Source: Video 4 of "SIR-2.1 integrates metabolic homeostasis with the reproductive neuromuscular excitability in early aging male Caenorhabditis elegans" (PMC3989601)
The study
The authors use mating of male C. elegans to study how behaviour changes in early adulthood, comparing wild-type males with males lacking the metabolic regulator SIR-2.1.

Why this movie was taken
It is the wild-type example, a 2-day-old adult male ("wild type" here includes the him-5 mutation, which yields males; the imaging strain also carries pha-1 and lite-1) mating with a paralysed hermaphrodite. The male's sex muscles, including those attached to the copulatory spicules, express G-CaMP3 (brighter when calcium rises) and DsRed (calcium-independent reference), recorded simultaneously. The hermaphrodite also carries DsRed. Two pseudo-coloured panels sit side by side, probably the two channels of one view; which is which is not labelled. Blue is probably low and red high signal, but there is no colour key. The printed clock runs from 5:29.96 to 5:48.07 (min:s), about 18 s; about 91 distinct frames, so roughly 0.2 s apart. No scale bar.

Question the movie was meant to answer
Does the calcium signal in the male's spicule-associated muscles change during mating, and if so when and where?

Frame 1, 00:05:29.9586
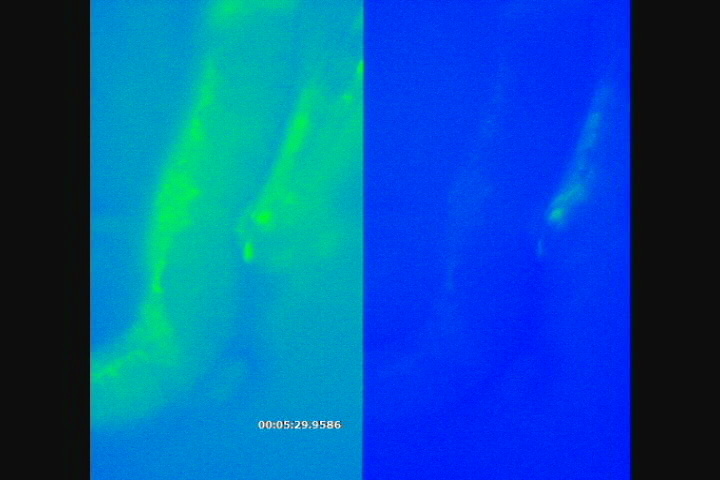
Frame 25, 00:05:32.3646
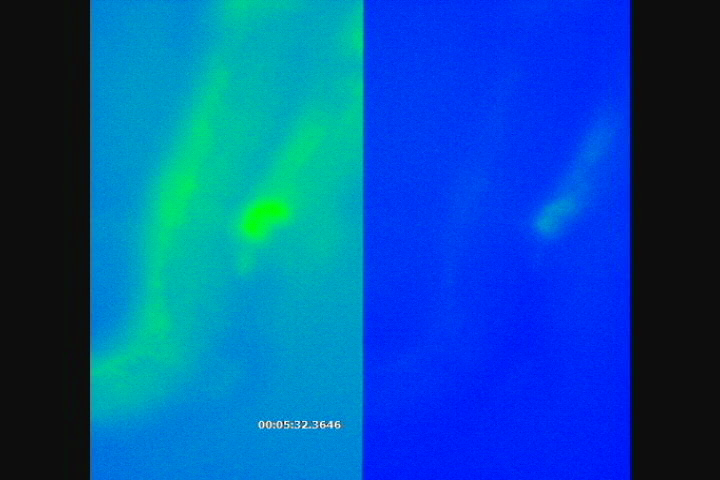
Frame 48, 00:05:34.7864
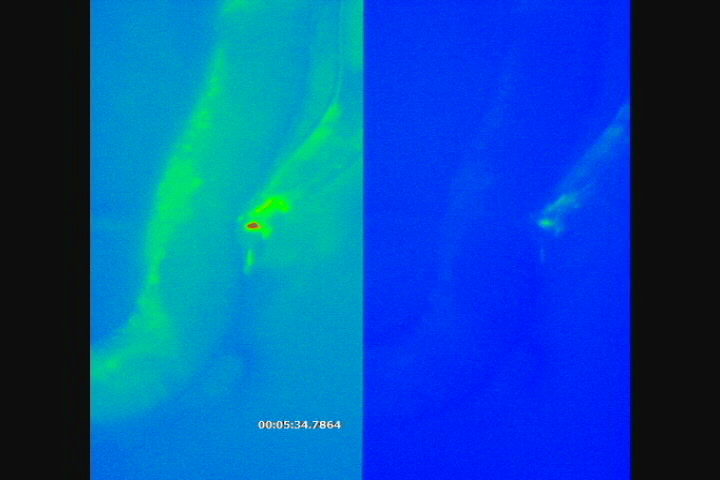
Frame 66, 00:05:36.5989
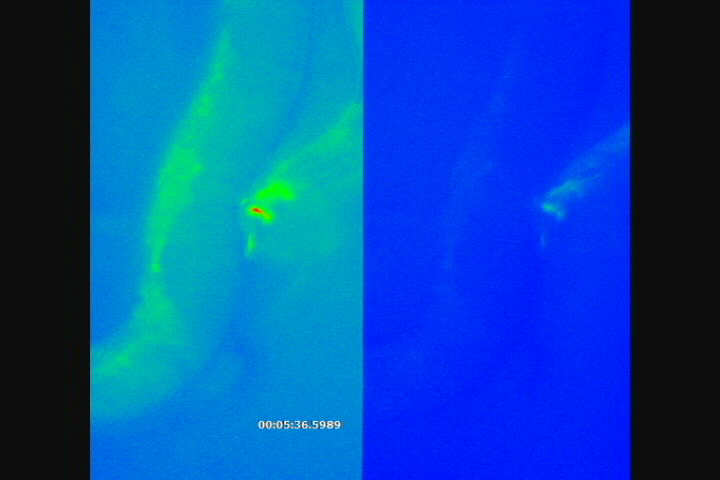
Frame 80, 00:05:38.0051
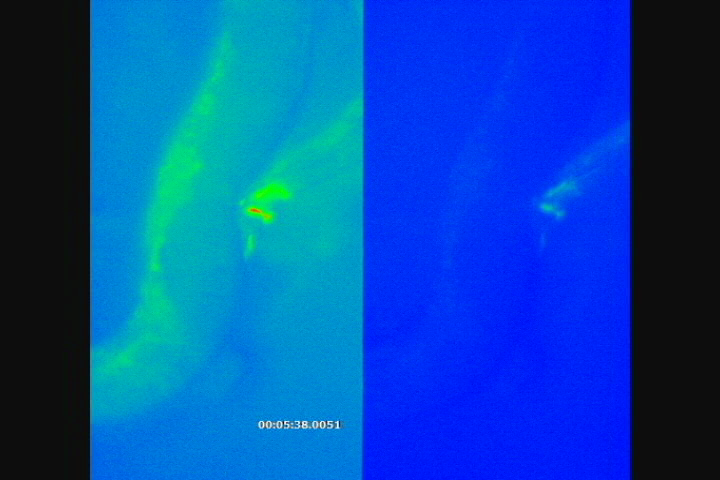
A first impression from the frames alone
Abrupt calcium surge as the tail stops against the hermaphrodite. Seen: the tail muscles shift and condense from 5:29.96 to 5:30.96. The putative G-CaMP3 signal then jumps at the cloacal end by 5:30.96–5:31.36, while putative DsRed changes little and the forward strip does not follow. Established: calcium triggers contraction, and contact at the vulva drives these muscles through cholinergic neurons. Inference: contact or the start of spicule insertion switches on a restricted muscle group. This directly answers the movie's question.

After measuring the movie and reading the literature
Male sex muscles light up at spicule insertion
In this one clip, calcium in the mating male's tail-end sex muscles roughly doubles against the reference colour within about half a second, which matches the spicule-insertion response that the paper itself reports and plots.

When a male C. elegans breaches the vulva, the muscles that push his copulatory spicules must contract and hold. The reader noticed that about one second into this clip the muscles around the cloaca suddenly brighten in one panel and not the other. In the one wild-type male shown, that is correct.

I turned the colours into a brightness scale and compared the two panels at the tail. The ratio is about 1.0 at the start, 1.25 at frame 9, 1.70 at frame 11 and 2.44 at frame 15, while the right-panel total barely changes. This rise of 1.34 over four distinct frames compares with at most 0.25 anywhere after frame 36. The tail slows just before and during it; the hermaphrodite and background do not brighten. Strong defocus soon follows and does disturb the measure, with changes of up to about 0.5, but it cannot account for the surge. The size depends on the unlabelled palette, between 1.6-fold and 3.7-fold.

The cause is not visible here: there is no transmitted light and the spicule cannot be seen. The male appears already pressed against his mate before the signal climbs, and it stays raised. A hazy band then grows inside the hermaphrodite beside his tail about 13 seconds later, which I infer to be sperm transfer. The delay fits published intervals after insertion. Against this, a smaller second rise near five seconds could be the true penetration, with the first surge being prodding. I put insertion at about 70%.

The proposal that only a restricted muscle group responds is weaker. The forward strip does not rise here, but it is measured poorly, and in Video 5, a sir-2.1 mutant, a forward region rises as well, from 1.94 to 3.54, alongside the tail, 3.42 to 6.34. That mutant surge is the event that Figure 3B prints, with the identical clock, as 'Insertion'.

Nothing is left as new. The paper cites Video 4 for a 129% rise at insertion followed by partial decline, and Figure 3A plots five such traces. A sister study reports a first sex-muscle peak 1.3 seconds after insertion, and an earlier one reports rises at vulva contact. The movie shows its intended result. The one caution is that the colour dip at 1.6-2.4 seconds is mostly defocus rather than a calcium oscillation.

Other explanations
1. Vulva contact or prodding, with penetration later (about 25%). For: PMC3499252 reports rises in these muscles on vulva contact; source traces show transients before the insertion arrow; second rise at 4.8-5.2 s, box ratio 2.3 to 3.1. Against: the signal stays high and the male appears already apposed before the rise.
2. Focus or movement artefact (about 4%). For: the ratio does change by about 0.5 with refocus, and the muscle condenses. Against: the surge is +1.34, the reference integral is steady, and the ratio remains at least 2.0 through the strongest defocus.
3. Display-palette artefact (about 3%). For: green-to-red crossing exaggerates contrast. Against: 1.6x rise remains with red clipped.
4. Overall brightness change (<1%). Against: hermaphrodite and background do not rise.

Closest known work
Nearest: PMC3989601, the source (opened): same sensor, muscles and event, already plotted; nothing is left as new. PMC4103683 (passages opened): first sex-muscle calcium peak 1.3 ± 1.7 s after insertion, second at 11 ± 3.9 s; sperm initiation ~14 s after insertion, release ~3 s later; different question. PMC3499252 (passages opened): rises in gubernacular erector, protractor and anal depressor on vulva contact; also says focus and motion can give about 20% change. PMC5295609 (passages opened): these muscles are active during insertion and sperm movement; focuses on defecation components. PMC10837012 (abstract only): muscle GCaMP and posture across mating.

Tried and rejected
Peak brightness alone: halves with defocus. The colour dip at 1.6-2.4 s as a calcium oscillation: sharpness and peak fall in both panels. Restriction of the response to the cloacal end as a general feature: contradicted by Video 5. Whole-image panel alignment in Video 4 correlated poorly (0.16) though its offset agreed with landmarks. For Video 5 the first ratios used the Video 4 offset and unequal regions; re-aligned (correlation 0.77) with equal regions in a check, same conclusion. First Video 5 clock crop missed the clock, repeated in a check.

